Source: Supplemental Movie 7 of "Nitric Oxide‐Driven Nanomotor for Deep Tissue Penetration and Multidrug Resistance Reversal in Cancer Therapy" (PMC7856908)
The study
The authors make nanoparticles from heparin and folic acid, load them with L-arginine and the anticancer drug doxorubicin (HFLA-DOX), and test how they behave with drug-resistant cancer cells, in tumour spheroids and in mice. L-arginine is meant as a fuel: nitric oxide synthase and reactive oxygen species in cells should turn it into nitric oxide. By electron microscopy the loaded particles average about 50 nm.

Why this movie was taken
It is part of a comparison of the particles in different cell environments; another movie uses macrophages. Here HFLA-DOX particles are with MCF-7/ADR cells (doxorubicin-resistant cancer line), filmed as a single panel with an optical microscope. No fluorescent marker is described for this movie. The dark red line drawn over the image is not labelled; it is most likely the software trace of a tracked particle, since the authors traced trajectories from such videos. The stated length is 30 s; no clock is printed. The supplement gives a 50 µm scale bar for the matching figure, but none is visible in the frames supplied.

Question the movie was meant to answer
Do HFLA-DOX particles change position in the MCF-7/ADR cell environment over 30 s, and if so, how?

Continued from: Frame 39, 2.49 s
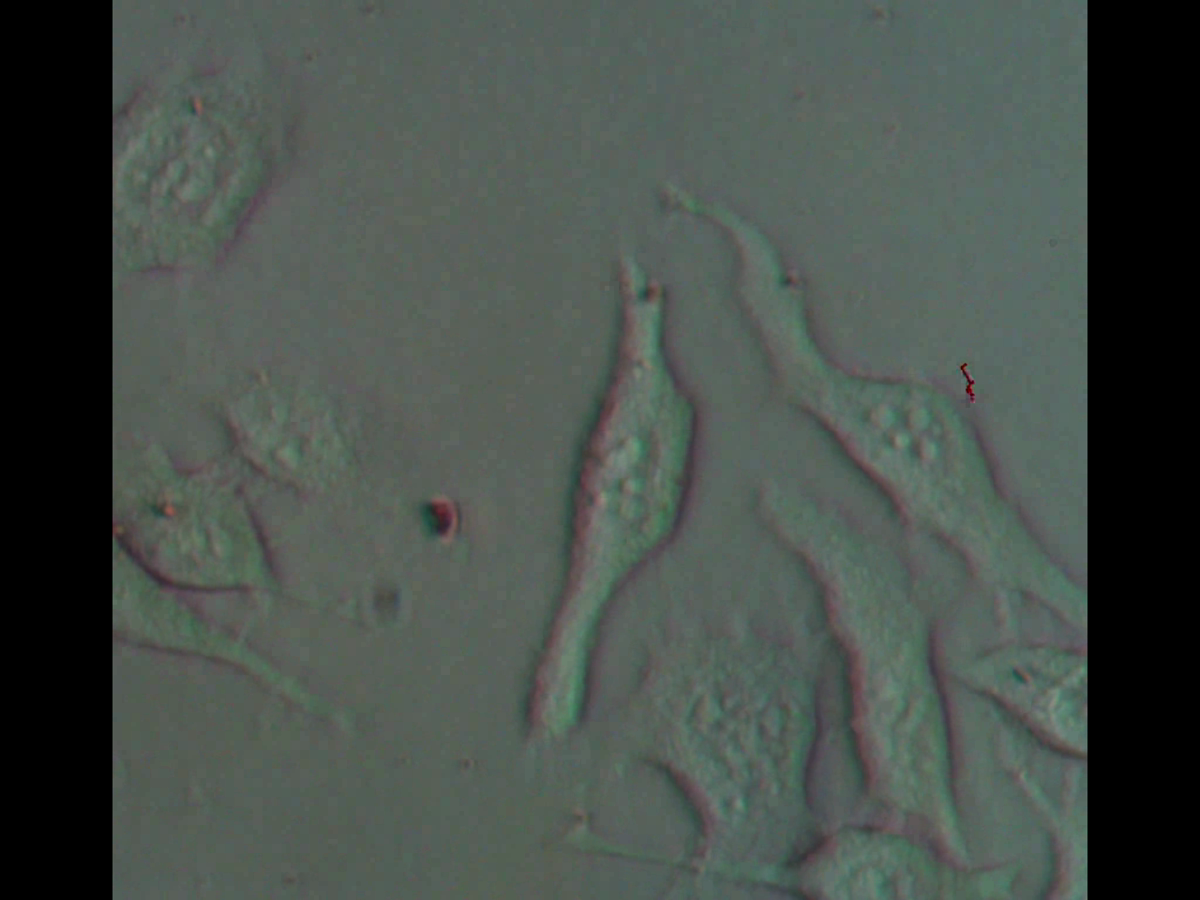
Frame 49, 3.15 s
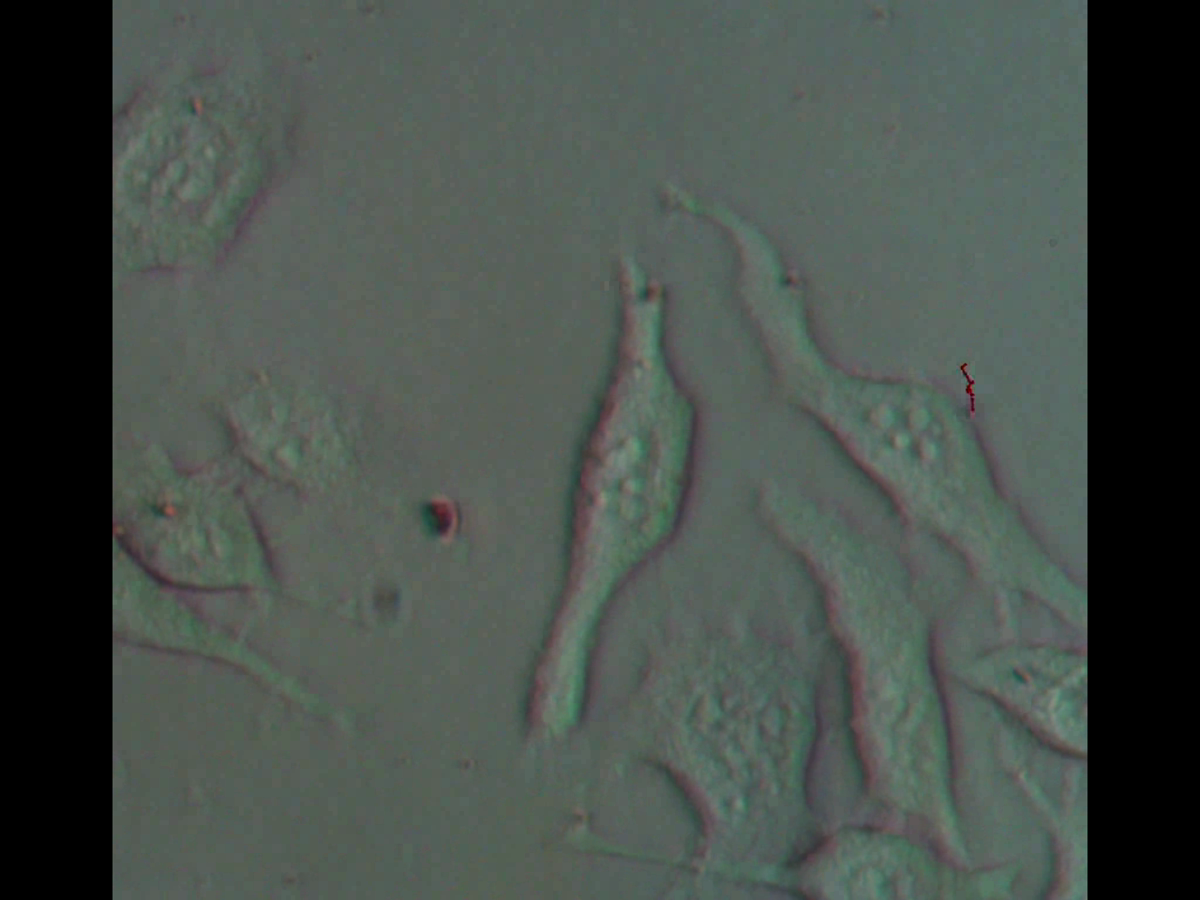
The particle has kept its heading and has now reached the visible margin of the spindle cell. Its trace extends nearly straight, adding about 2 µm on the guessed scale, and ends at the cell's refractive border, which slants across the particle's course. This image cannot show whether the particle touches the membrane or lies at another height.

A gain of 2 µm in 0.66 s is within reach of free diffusion. The total is more telling: about 7 µm net in 3.15 s, against a typical 3 to 4 µm for clusters 0.5 to 1 µm across. Persistent drift now looks more likely, through nitric oxide-driven pushes or a weak current, though chance remains possible for a small cluster.

If folate or heparin groups bind the surface, the particle should soon become confined there. The MCF-7/ADR cells show no response.

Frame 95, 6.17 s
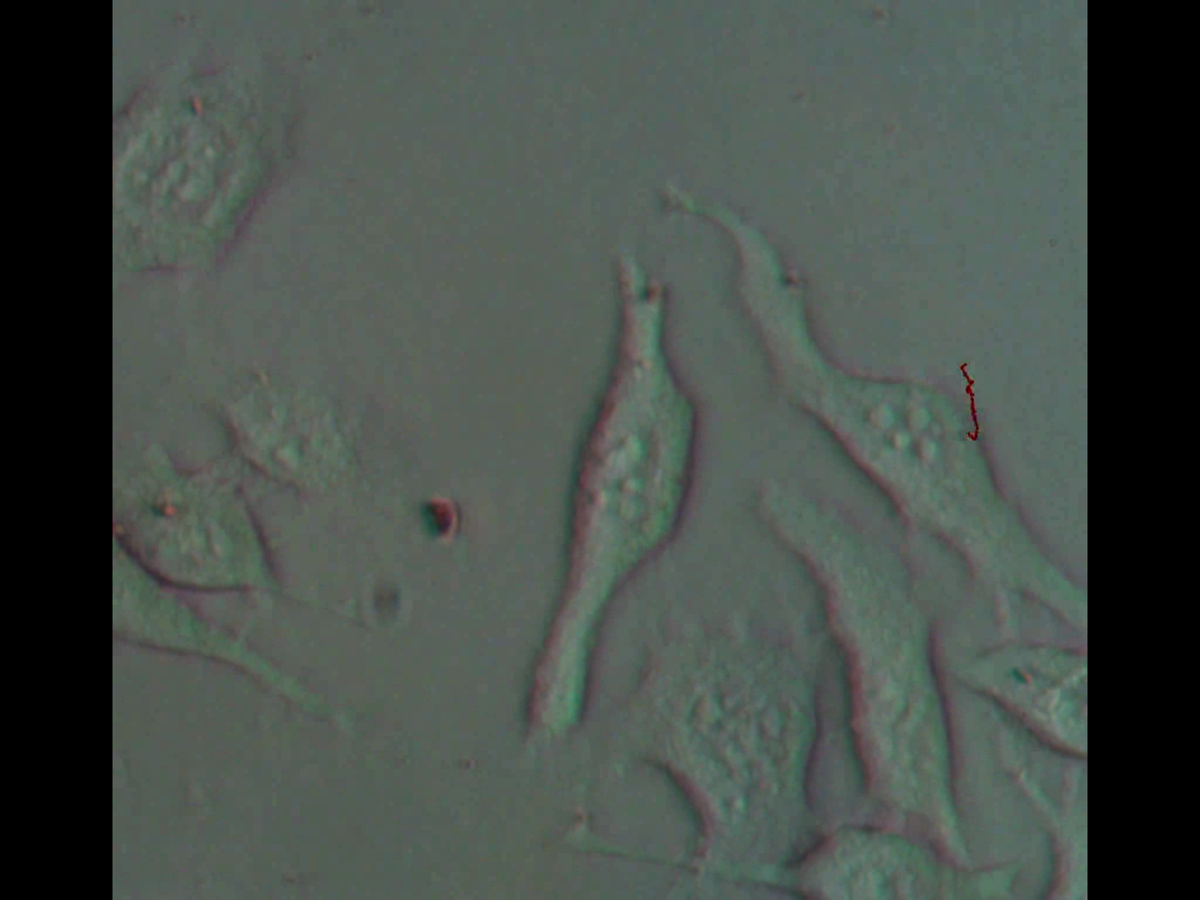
The particle has crossed the spindle cell's margin and now overlaps its body in projection. It crept along the border until about 5.5 s, then turned inward and curled slightly back, with its faint image still near the end of the trace. It could lie on the membrane or in medium above or below the cell. Entry is unlikely so soon, since endocytosis in other cells usually takes minutes.

The confinement I predicted for folate or heparin binding has not clearly appeared: the particle advanced about 4 µm more on the guessed scale, then made the small hook, which could be weak contact or a random turn. Its net displacement is now about 10 µm in 6.2 s, against a typical 4 to 6 µm for free clusters 0.5 to 1 µm across. Persistent drift is therefore better supported, but nitric oxide-driven pushes and a weak current remain unseparated. The inward turn shows no proven attraction. The MCF-7/ADR cells show no visible response.

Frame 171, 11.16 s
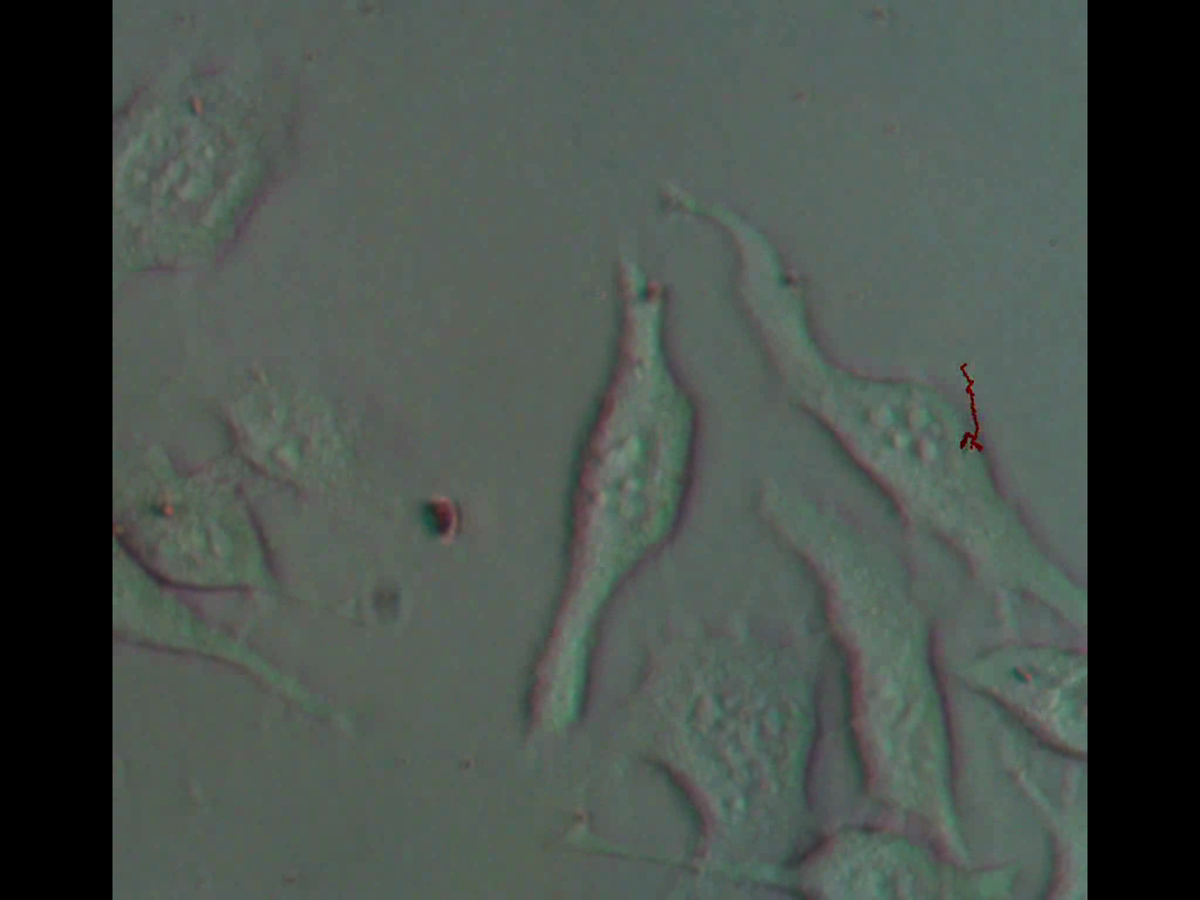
The particle has stopped advancing and now moves back and forth over the edge of the spindle cell. Its trace thickens into two short lobes, one reaching further over the cell body and one returning toward the margin. Most of this was drawn by about 9.6 s, with little outward growth since.

On the same guessed scale, the particle covered a patch only about 3 µm across in 5 s, whereas a free cluster 0.5 to 1 µm across would typically diffuse 3.5 to 5 µm. The confinement I found missing at 6.17 s may now be emerging, probably through drag near the membrane or weak, reversible binding of folate or heparin groups; chance is not excluded.

Persistent drift is weaker as an explanation, since the net displacement is still only about 11 µm, against a typical 5 to 8 µm. A steady current would need the cell to hold the particle, and nitric oxide-driven pushes would have to be restrained or poorly directed. The trace does not show uptake, and the MCF-7/ADR cells keep their shape.

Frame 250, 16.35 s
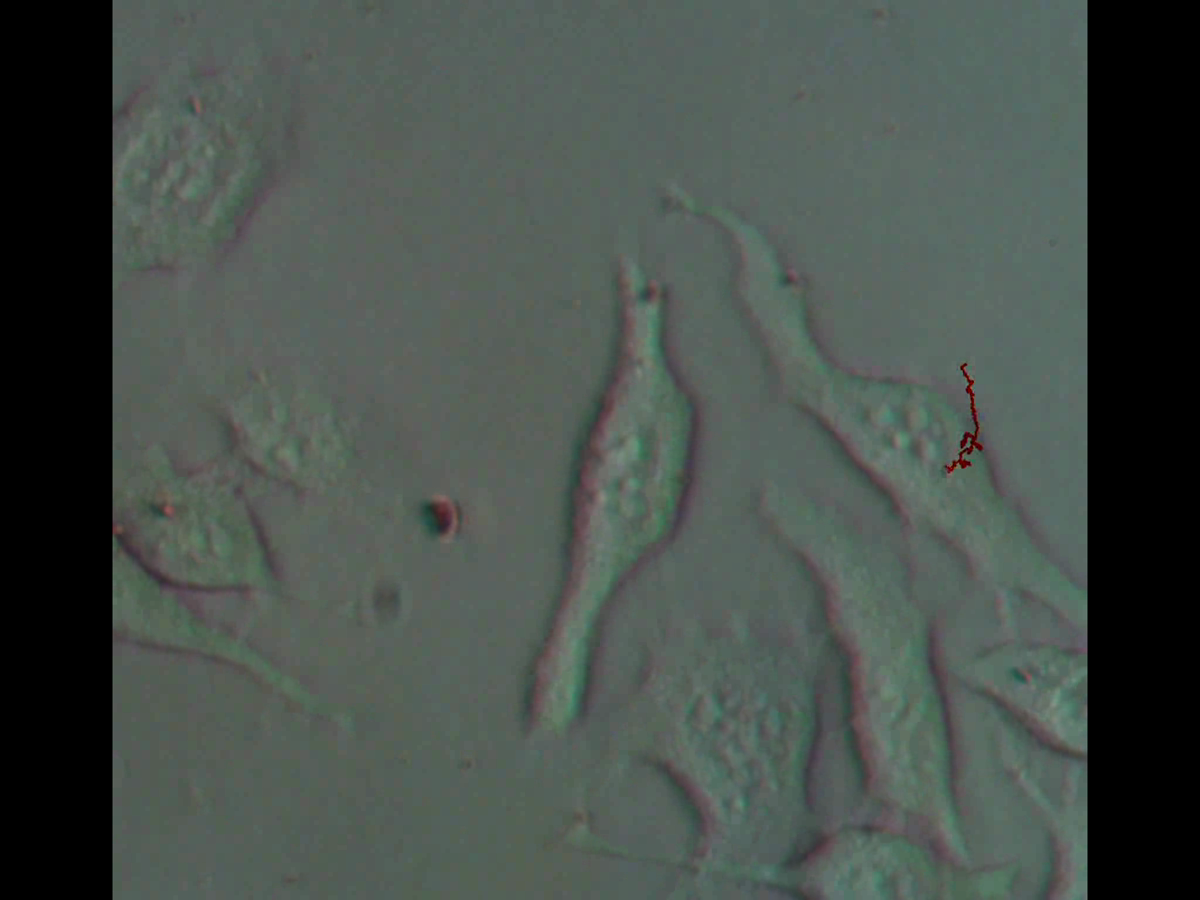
The particle has escaped its back-and-forth patch and moved further over the spindle cell's body, so the confinement I saw emerging at 11.16 s was temporary. The trace leaves the two lobes, makes a short side excursion by about 13.5 s, then heads toward the cell's midline from about 14.5 s. The particle's faint image sits at the tip.

On the same guessed scale, it moved about 4 µm in 5.2 s, within the 3.5 to 5 µm typical of free clusters 0.5 to 1 µm across. Such mobility suggests that it is in medium above the cell or only loosely attached. In the crowded cytoplasm, a cluster this size would usually diffuse far more slowly, though motor-driven transport could move it.

A second, fainter particle is also mobile. It came clear of the other spindle cell's flank at about 10 s and has since moved about 3.5 µm through open medium, in nearly the same direction as the tracked one. Its composition is unknown, and both moves are within diffusion, but the likeness makes a weak current shared by both more plausible. Nitric oxide-driven pushes remain unproven. The MCF-7/ADR cells are unchanged.

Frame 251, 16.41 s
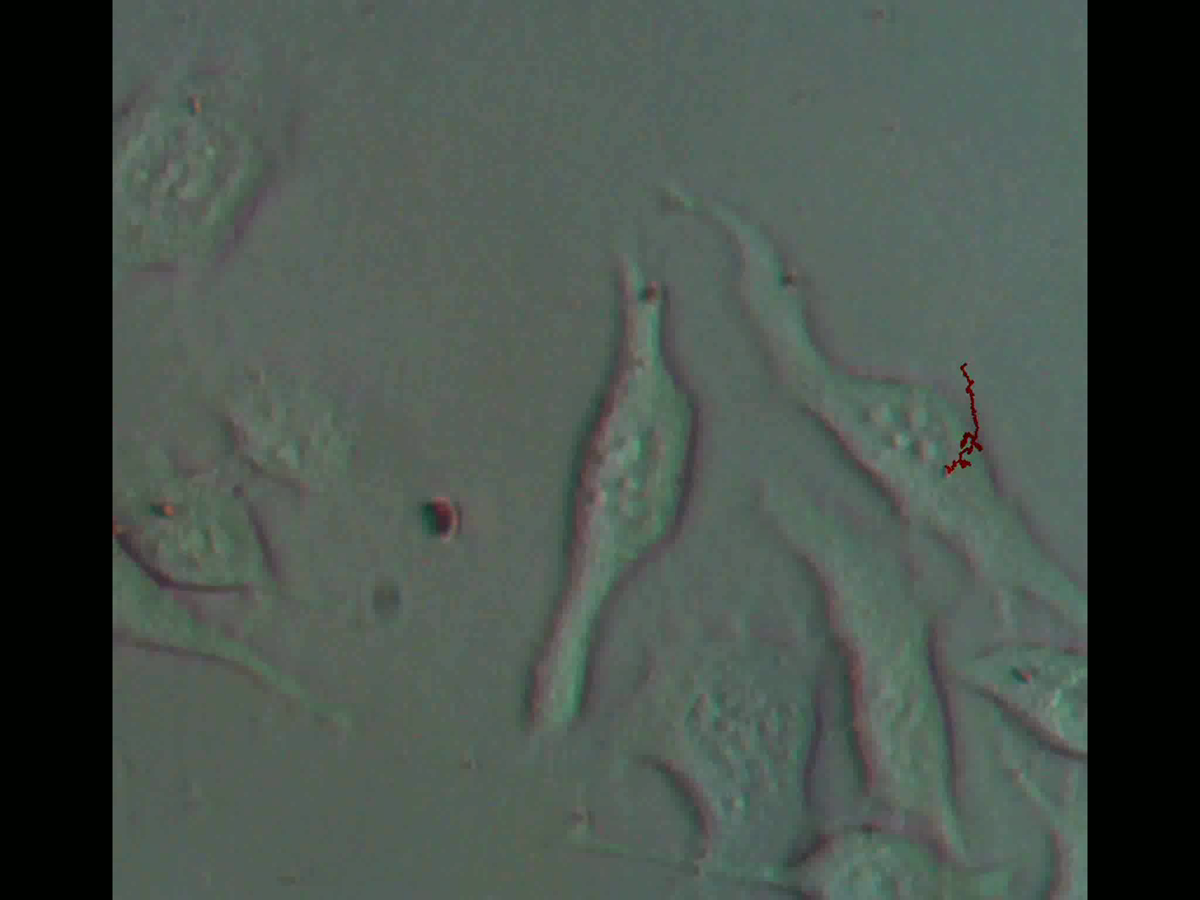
The particle makes no detectable move in this 0.06 s: its trace ends at the same point over the spindle cell's body, with its faint image still at the tip. A free cluster 0.5 to 1 µm across would typically diffuse only a few tenths of a micrometre in that time, close to what tracking can resolve here. The stillness therefore shows neither binding to the membrane nor a lapse in nitric oxide production, and it leaves the recent move toward the midline unexplained.

The MCF-7/ADR cells keep their outlines and processes. The rounded bodies in the neighbouring cell look slightly crisper, but contrast shifts across the whole field at once, so this is an imaging or compression change rather than a cell response to the particle.

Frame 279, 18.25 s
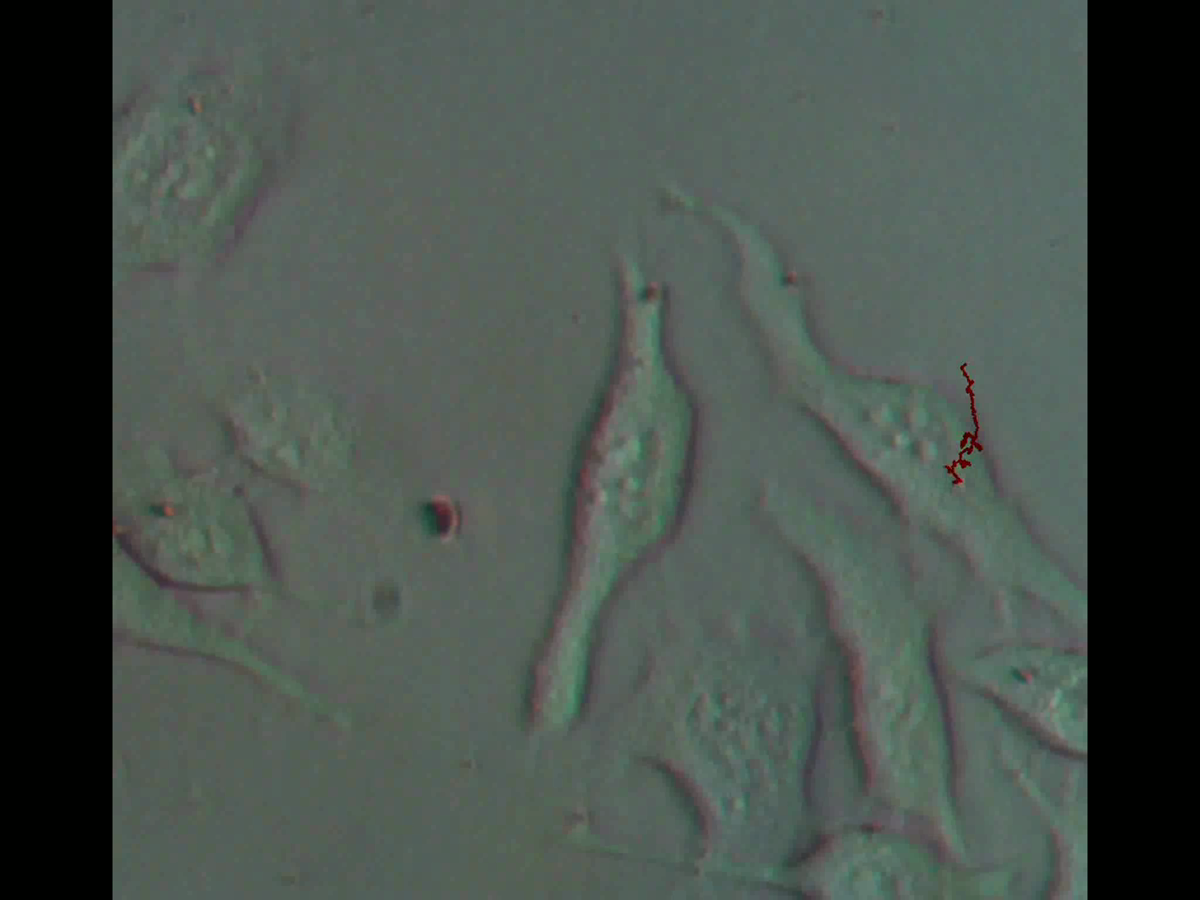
The particle has turned away from the spindle cell's midline and now moves roughly along the cell's long axis, so the inward heading of the last leg has not lasted. Its trace folds back sharply, with most of the new leg drawn by about 17.3 s and little added since. On the same guessed scale it gained about 2.5 µm in 1.84 s, within the 2 to 3 µm typical of free clusters 0.5 to 1 µm across.

Random collisions, perhaps with some drag near the membrane, are enough to explain this. Transport along microtubules could also follow the cell's axis, but one short leg and no evidence of uptake make that a weak case.

The second particle, in open medium beside the other spindle cell, moves about 2 µm in the same time. It too has turned away from its earlier course, within about 30 degrees of the tracked particle's new heading. Two particles beside different cells changing course alike is easier to explain by shared, uneven flow than by transport inside one cell, although chance could produce it. The MCF-7/ADR cells are unchanged.

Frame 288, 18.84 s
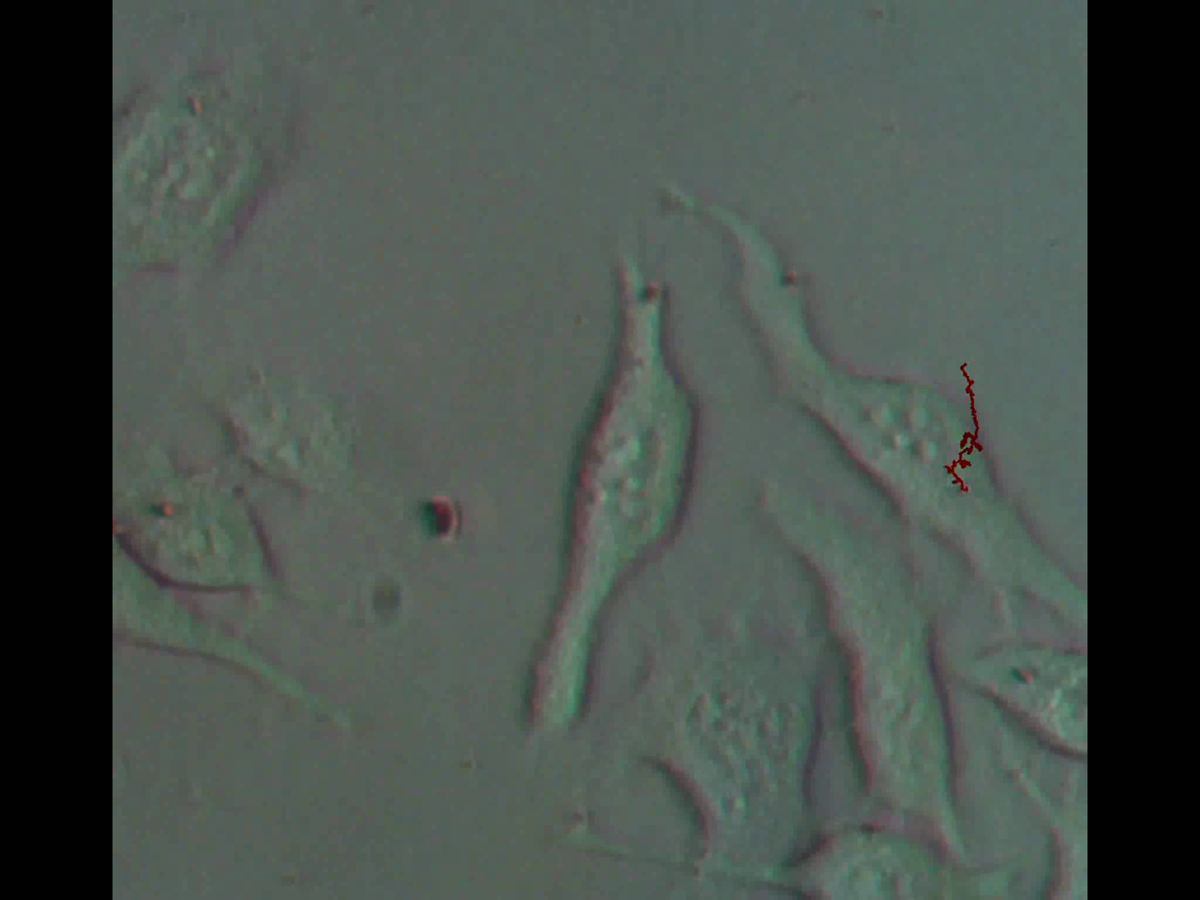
The particle continues along the spindle cell's long axis, so the turn it made by 18.25 s has held for now. Its trace extends beyond the earlier leg and its short side spur, and the particle's image is still at the tip over the cell body. On the same guessed scale it gained about 1.3 µm in 0.59 s, within the 1.2 to 1.8 µm typical of free clusters 0.5 to 1 µm across.

Random collisions therefore suffice. The pace also suggests that the particle is not firmly bound to the membrane. Nitric oxide-driven pushes or transport along microtubules could produce the same leg, but neither is needed. Net displacement is now about 17 to 18 µm, against a typical 7 to 10 µm, with the early run contributing the largest share.

The second particle beside the other spindle cell shifts by less than about half a micrometre here. It moved several micrometres before this, so it is free rather than stuck, and its short pause shows only that any shared flow is weaker than random motion over half a second. The MCF-7/ADR cells show no response.

